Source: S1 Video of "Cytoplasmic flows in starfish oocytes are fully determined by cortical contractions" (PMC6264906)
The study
The authors combine live imaging, image analysis and mathematical modelling to study surface contraction waves, cell shape and cytoplasmic flows in oocytes of the bat star Patiria miniata during meiosis I.

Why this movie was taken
To record the whole cell in 3D. One oocyte, about 180 µm across, was injected with Alexa647-labelled 10 kDa dextran (grey to white), a filler that marks the cell volume, not a specific structure. It was treated with maturation hormone (1-methyladenine) and left free in a glass-bottom dish; no inhibitor is mentioned. Airyscan Fast microscope, 25x water objective, z-slices 2 µm apart. Single panel: fluorescence shown in 3D inside a white box with grid; scale bar 90 µm. The paper does not say what the very bright area is. Timing is unsure: the paper states one stack every 7 s over 15 min, but the printed clock runs 0:00 to 1:20 over 81 frames, one second per frame, probably not real time.

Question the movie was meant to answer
Does the shape of the whole oocyte change over the recording, and if so where, when and with what geometry?

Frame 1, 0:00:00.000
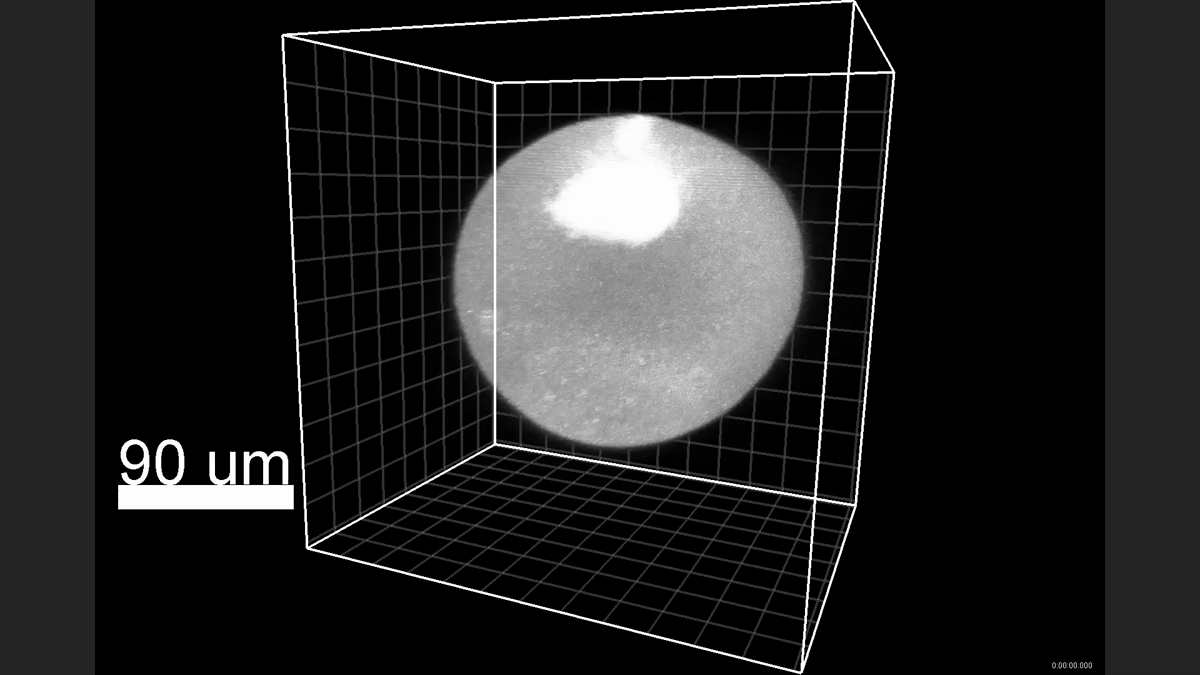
This starfish oocyte is a single large cell: yolk-rich cytoplasm enclosed by a thin actomyosin cortex whose tension sets its shape. In other work, 1-methyladenine activates Cdk1-cyclin B, the large nucleus (germinal vesicle) near the animal pole breaks down, and a small meiotic spindle anchors to the cortex there. As Cdk1 activity falls after metaphase I, Rho-driven myosin contraction sweeps across the cortex as a surface contraction wave, usually from vegetal to animal pole, arriving there as the first polar body forms (PMC5636809). The experiment asks how such cortical activity reshapes a free, unconfined cell. Dextran marks volume, so it can reveal changes in shape but cannot show Cdk1, Rho, myosin or the spindle directly.

At this moment the oocyte is smooth, with no furrow, bulge or polar body, but it is not quite a sphere: it is about 5% wider than long, with a flattened shoulder beside the top and one straighter flank lower down. Cortical tension or stiffness is therefore probably slightly uneven already; another starfish species was also slightly collapsed along this axis some minutes before its polar body bulged (PMC3832532). Because this axis lies close to the optical axis, the cell's weight or the axial scale could add to the flattening. Dextran is concentrated in an off-centre mass with a narrow neck reaching the surface. This is probably yolk-poor material from the former germinal vesicle, which would place the animal pole at the neck, though unevenly spread injected dextran could look similar. One frame cannot fix the meiotic stage.

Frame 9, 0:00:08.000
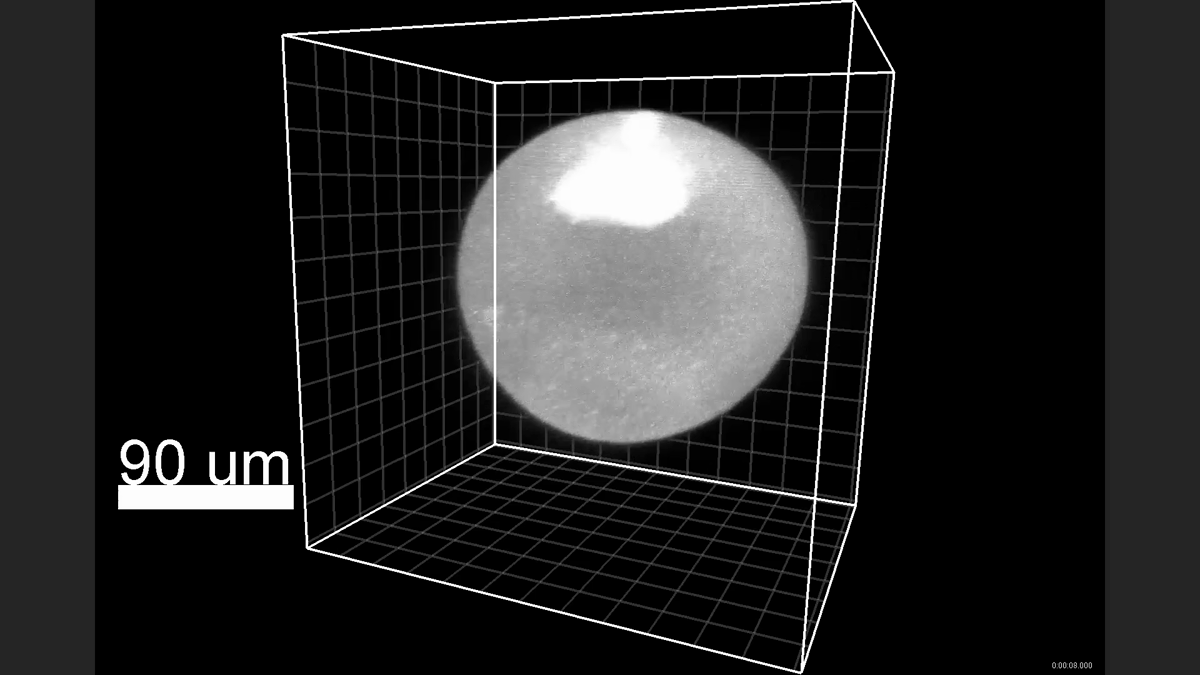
The oocyte's interior is shifting while its cortex still holds the cell close to its starting shape. The dextran-rich mass retracts steadily toward the surface: its deep edge flattens and moves several micrometres poleward, and the neck broadens into it. The oocyte itself drifts slightly, but by too little to explain this, and its outline keeps the same proportions, with no furrow or travelling band of flattening.

A directed cytoplasmic flow toward the presumed animal pole would explain this, since diffusion should spread and blur the mass rather than draw it up. In a closed, nearly incompressible cell, cytoplasm moving one way must be balanced by return flow elsewhere, and weak uneven cortical contraction could drive both without an obvious change in outline. An early vegetal contraction is therefore possible but not shown. Slow rotation could also foreshorten the mass, though specks near the cell's side move little relative to its outline, which argues against a large turn.

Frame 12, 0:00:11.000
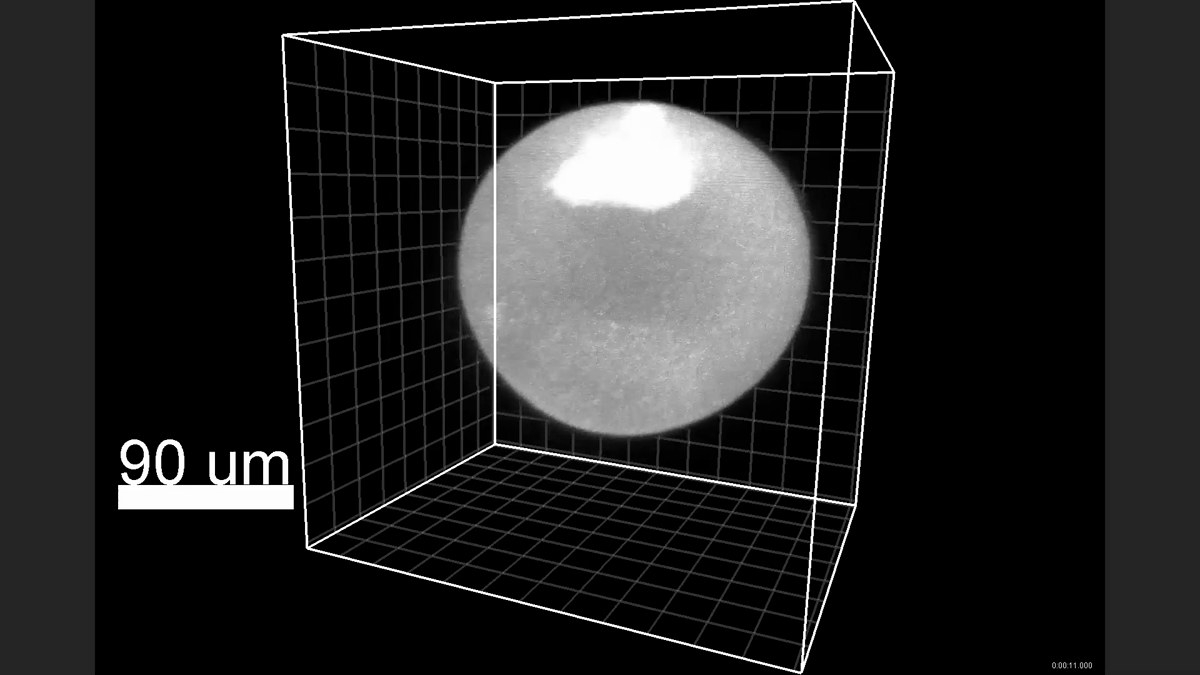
The oocyte is still moving its dextran-rich cytoplasm toward the presumed animal pole, and that material now also spreads sideways. Allowing for the whole cell's drift of about 4 µm in the same direction, the mass's deep edge comes roughly 3 to 4 µm closer to the polar surface, in small, even steps. At the same time the mass widens by a few micrometres and its shoulders rise beside the neck. Shortening while widening fits flow that meets the cortex and is turned aside. Simple foreshortening by rotation would not by itself widen the mass, so a flow looks more likely, though a turn of this irregular mass is not excluded.

The cortex still keeps the cell near its starting shape: length and width change by no more than about 1%, with no travelling band or furrow. The force is therefore probably weak or broadly spread; the dextran cannot show whether Rho and myosin are already active at the vegetal side.

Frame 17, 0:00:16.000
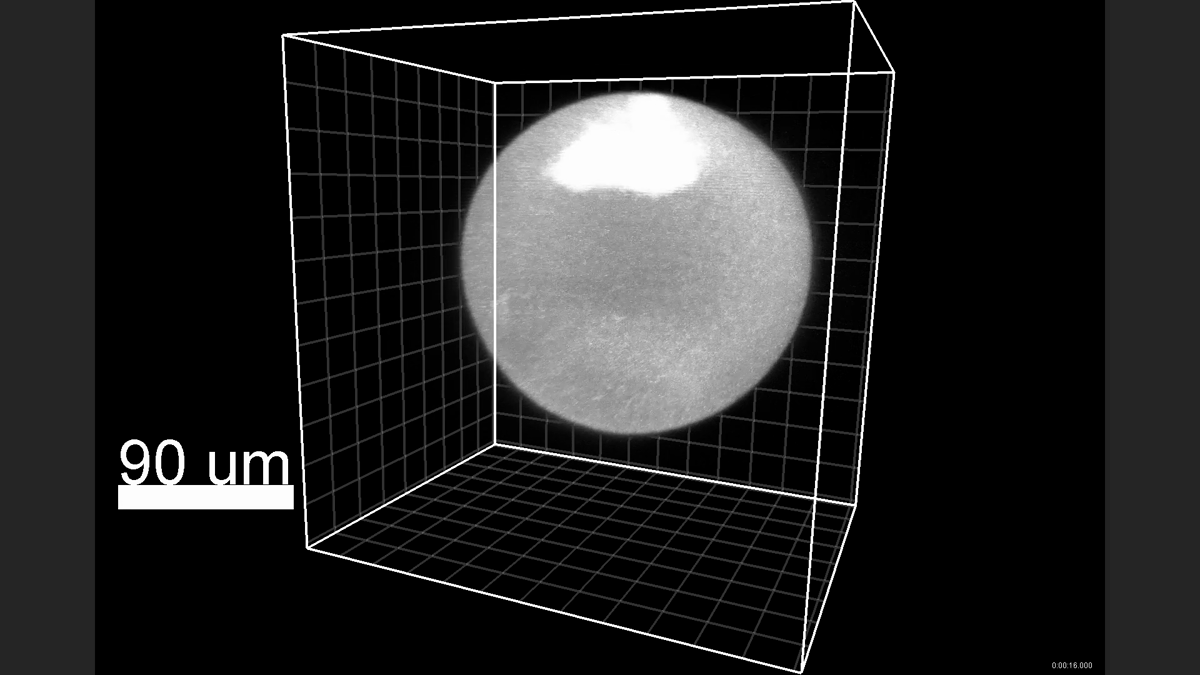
The oocyte is now beginning to change shape as its dextran-rich cytoplasm keeps moving toward the presumed animal pole. That pole advances by about 4 to 5 µm while the opposite end stays almost still, so the cell lengthens along this axis by roughly 2 to 3%. Its width stays the same or shrinks by about 1%. Drift would carry both ends together, and a move toward the viewer would enlarge both dimensions. The cell was slightly flattened along this axis, so lengthening makes it rounder.

The mass's deep edge also gains another 3 µm or so on the advancing surface, and the mass widens by several micrometres. Flow therefore still seems to meet the cortex and turn sideways. Lengthening and flow in the same direction fit mild contraction of the vegetal or lateral cortex pushing cytoplasm poleward, probably the start of a contraction wave. Still, no travelling band is visible, and a slow turn of a non-spherical cell could account for part of the change.

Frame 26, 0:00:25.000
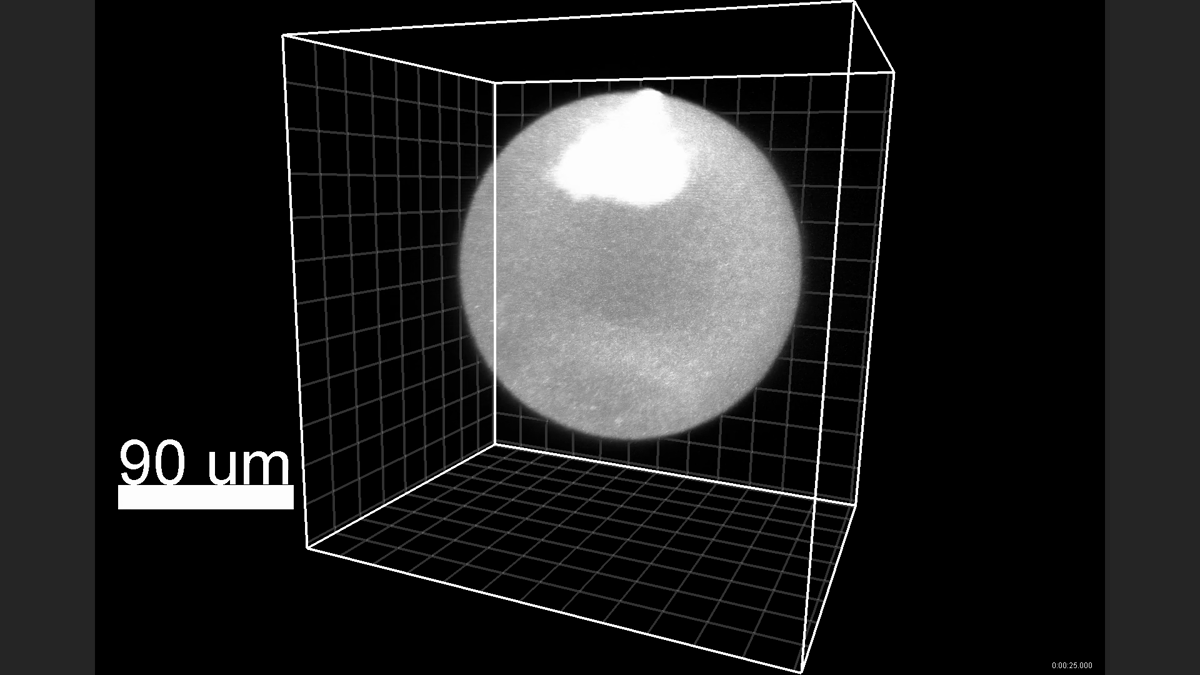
The oocyte is now squeezed around its middle: it goes from slightly flattened to slightly elongated, and its internal flow then reverses. The animal pole first rises another 3 µm while the cell narrows by about 2.5% across its width; then the vegetal end pushes out about 3 µm while the animal pole stops and begins to sink. The cell lengthens by about 2% to its greatest length just before the interval ends, and drift alone cannot explain this. Both flanks flatten slightly, their curvature falling by roughly a tenth, and the flattened zone moves from the vegetal side of the equator to about the equator.

A band of cortical contraction travelling toward the animal pole would produce this, as in other starfish oocytes, where such a band deforms the cell most near its equator (PMC5636809). The vegetal side would then be relaxing and refilling behind it. Myosin is not labelled, so the contraction itself is inferred; a tilt would be unlikely to flatten both flanks in step. The dextran-rich mass first pauses near the animal pole, then moves back inward, its deep edge travelling about 8 µm while the mass narrows by about 8 to 10 µm.

The cortex also forms a small pointed bulge where the neck meets the surface, probably where it is locally softer. No constriction separates it, so it cannot yet be called a polar body.

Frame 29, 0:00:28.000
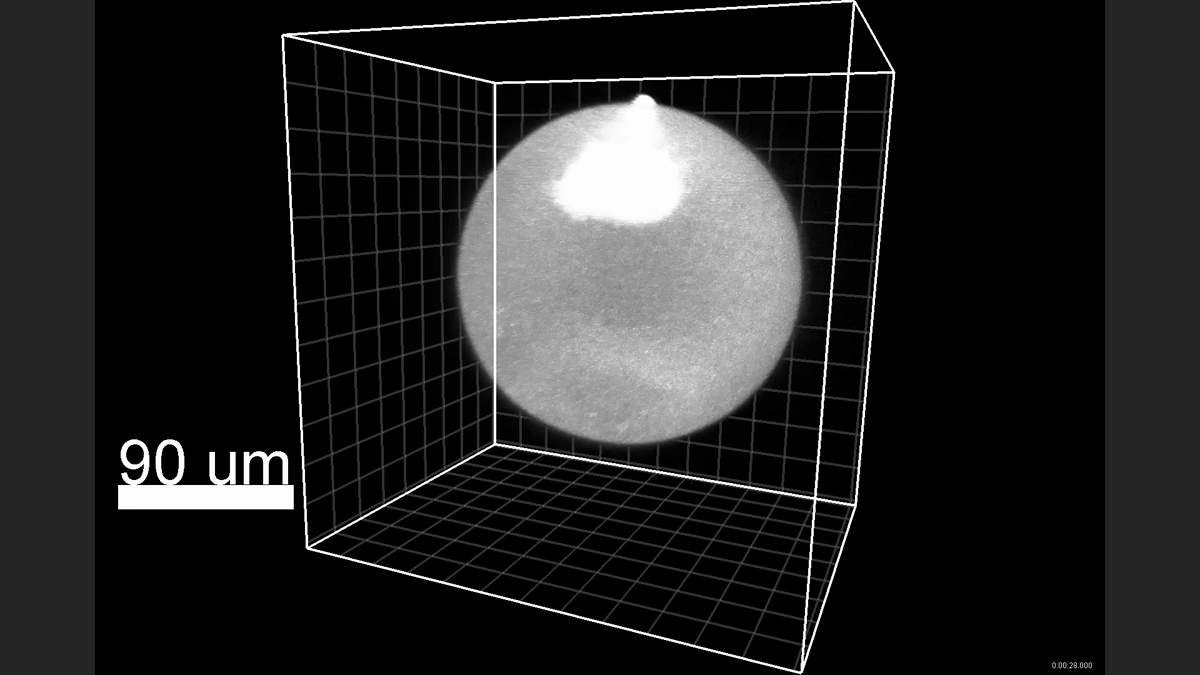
The oocyte's animal pole is now contracting while a small patch at its centre bulges out, probably the start of first polar body formation. The cortex around the neck sinks inward by about 6 µm, while the vegetal end moves outward by only 2 to 3 µm. The main cell body therefore shortens by roughly 2% and widens slightly, undoing its elongation. The dextran-rich mass moves about 9 µm inward, more than drift explains, and its neck narrows, as if cortex were tightening around it.

This fits the contraction wave reaching the animal pole and driving cytoplasm back toward a relaxed vegetal half. The bulge becomes a rounded knob about 12 µm wide, standing some 4 µm above the receding cortex, so part of its height comes from its surroundings sinking. In other work, the cortex over the spindle is softer and yields to pressure. The knob supports the animal pole assignment, but it remains broadly joined to the cell, and dextran cannot show a spindle or contractile ring.

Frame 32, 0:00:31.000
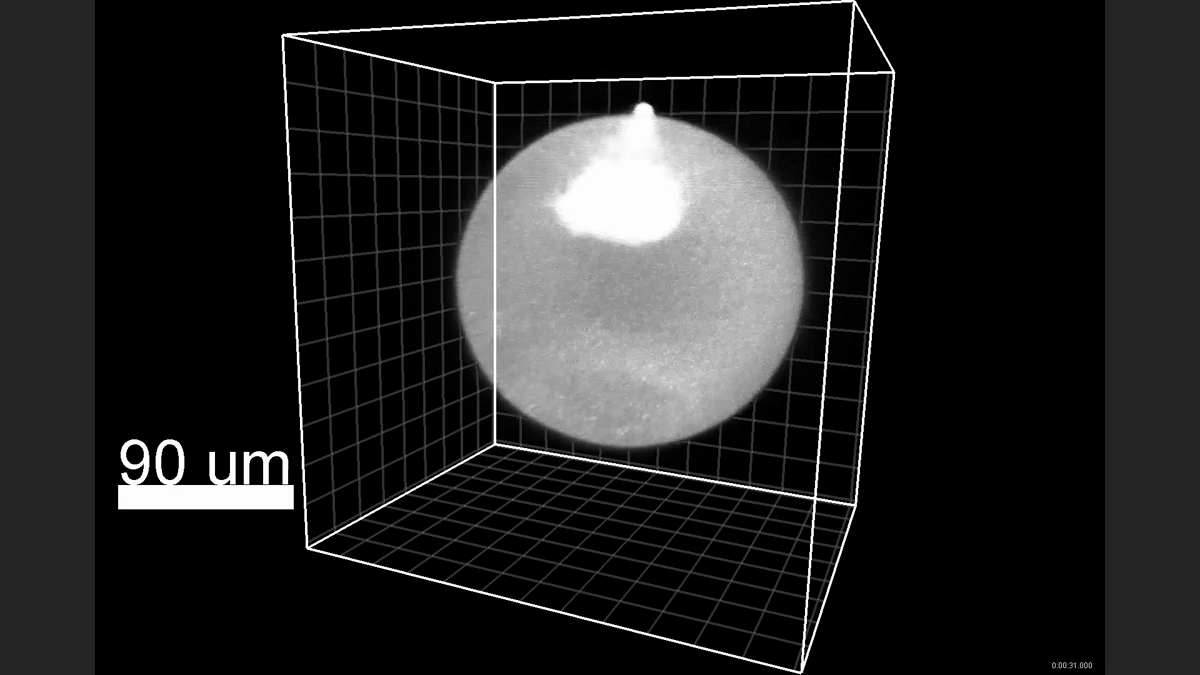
The oocyte's animal cap keeps contracting, flattening the cell and driving cytoplasm inward along its axis. The animal cortex sinks another 6 µm or so while the vegetal end moves out only about 2 µm. The cell therefore shortens by 2 to 3% and widens by about 1%, becoming clearly flattened along this axis. The dextran-rich mass travels about 11 µm inward at a steady pace, farther than the cortex beside the pole sinks, so it is carried by flow and not merely by cell drift.

The neck stays joined to the pole as the mass leaves, growing longer, thinner and dimmer. It is probably being stretched between the inward flow and cytoplasm held near the cortex, perhaps around the spindle. The knob also sinks, but less than the cortex beside it, so it now stands about 5 to 6 µm proud with steeper sides. A weakened cortex over the spindle, with tension rising around its base, would fit and has been reported in another starfish (PMC3832532). The whole-cell contraction is probably not what pushes the knob out, because in other work changing the wave's strength left the size of the protrusion unchanged (PMC5636809). No closing furrow is visible, so the polar body has not yet separated.

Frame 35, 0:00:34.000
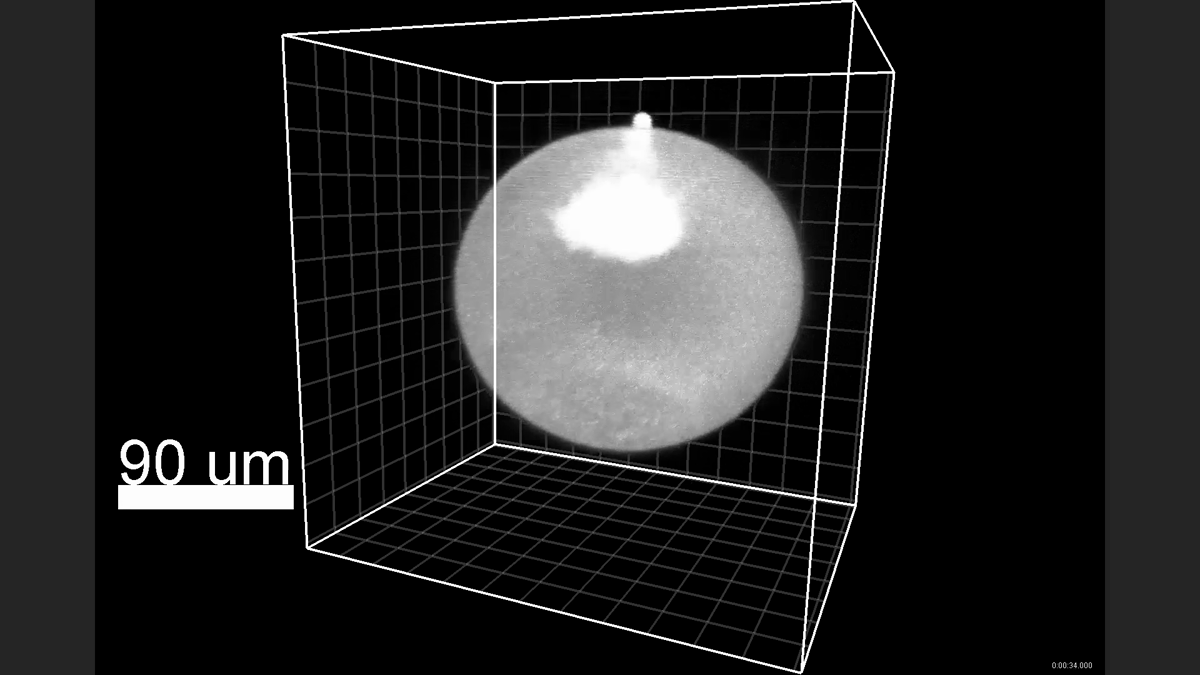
The oocyte's animal cap is still contracting, and the cell flattens further as its cytoplasm is pushed toward the vegetal side. The animal cortex sinks about 6 to 7 µm while the vegetal end moves out only 1 to 2 µm. The cell shortens by 2 to 3% and widens by about 1%, roughly what constant volume requires, so it is now about 8% wider than long. The dextran-rich mass moves about 9 µm inward at a nearly even pace, a little slower than before. Much of that matches the sinking cap, but the mass also gains about 5 µm on the cell's centre, so real internal flow continues.

The knob sinks less than its surroundings and now stands about 7 µm proud, rounder and with steeper flanks. Tightening cortex around a softer spindle site would probably do this. The thinning neck still runs into the knob, and no deep constriction has formed, so the presumed polar body remains joined to the cell.

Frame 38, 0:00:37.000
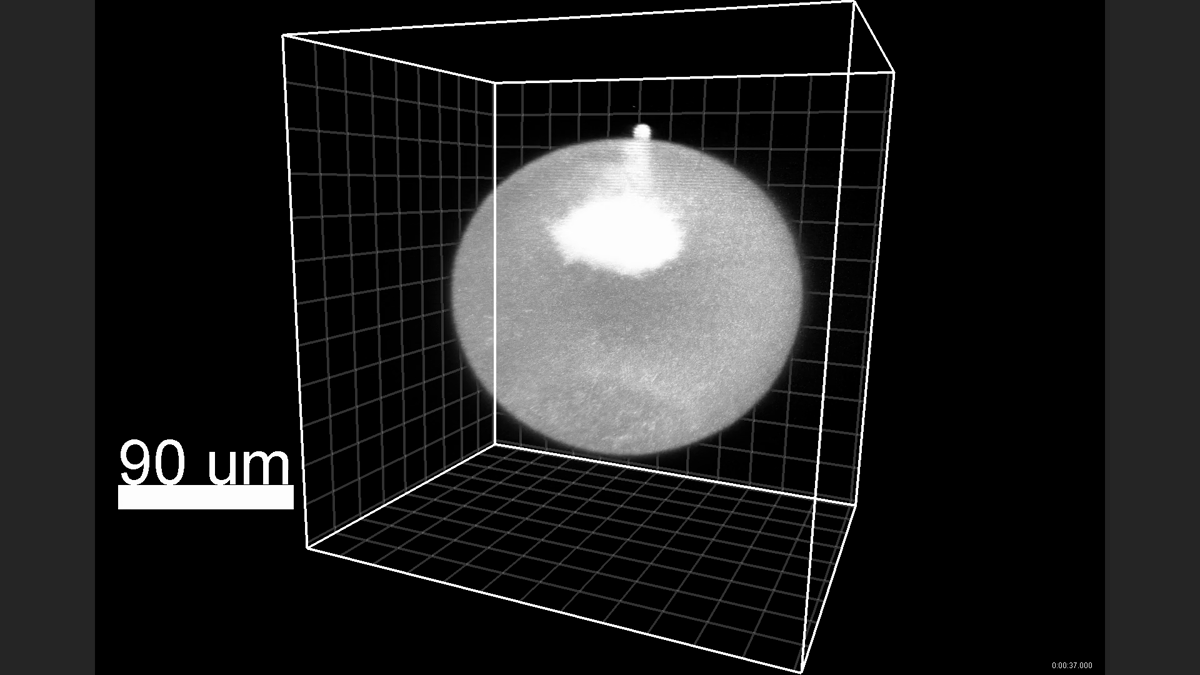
The oocyte's animal cap is still contracting, so the cell body flattens further and cytoplasm keeps moving toward the vegetal half. The animal cortex sinks about 6 µm while the vegetal end moves out only about 2 µm. The cell shortens by 2 to 3% and widens by less than 1%, leaving it about 11% wider than long. The dextran-rich mass moves about 7 µm inward and gains roughly 3 µm on the cell's centre, so internal flow persists beyond the sinking of the cap, but more weakly than before. The mass keeps its width, so it is carried along largely as a unit and does not spread sideways.

The knob rides down with the cap and keeps its height, but it becomes rounder and its base looks narrower. The neck below it thins and fades while the knob stays dextran-rich, leaving a sharper step between them. Cortex is probably beginning to tighten around its base, as expected for polar body formation, but the neck still reaches the knob and separation is not shown.

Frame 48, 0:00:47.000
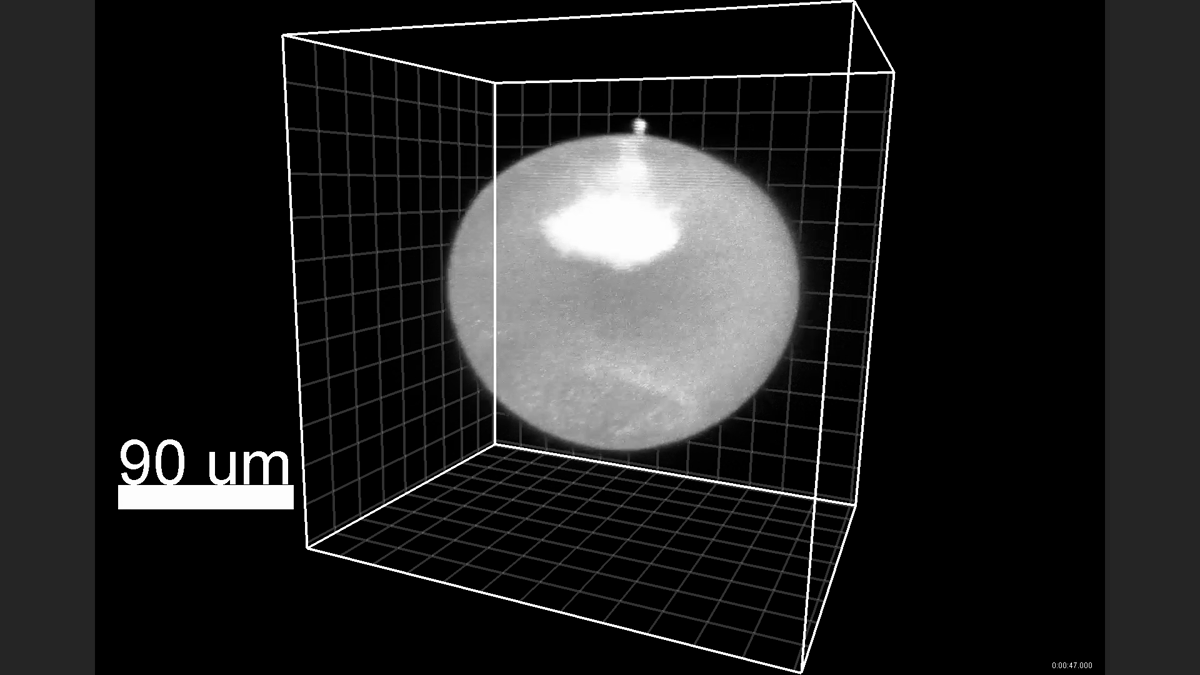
The oocyte's animal-cap contraction reaches its peak here, and the cell then just begins to recover. The animal cortex sinks another 1 to 2 µm early on, then stops. The cell is flattest about halfway through the interval, roughly 12% wider than long, and by the end has regained about 1% of its length. In the second half both poles shift 3 to 4 µm in the animal direction, which is mostly drift of the whole cell. The dextran-rich mass stops gaining on the cell's centre at peak flattening and then slips about 2 µm back toward the animal pole, so the inward flow has ended and may be starting to reverse. Contraction has probably weakened, but the cortex has hardly begun to round the cell up again.

The knob at the animal pole continues to change: it narrows from roughly 9 to 6–7 µm and dims, yet still stands clear of the surface on a narrower base. The rest of the cytoplasm keeps its brightness, so general fading of the label does not explain the dimming. A ring tightening at its base would fit, with some cytoplasm perhaps squeezed back; the lower neck brightens near the mass. Dimming alone could exaggerate the shrinkage, and full separation remains unproven.

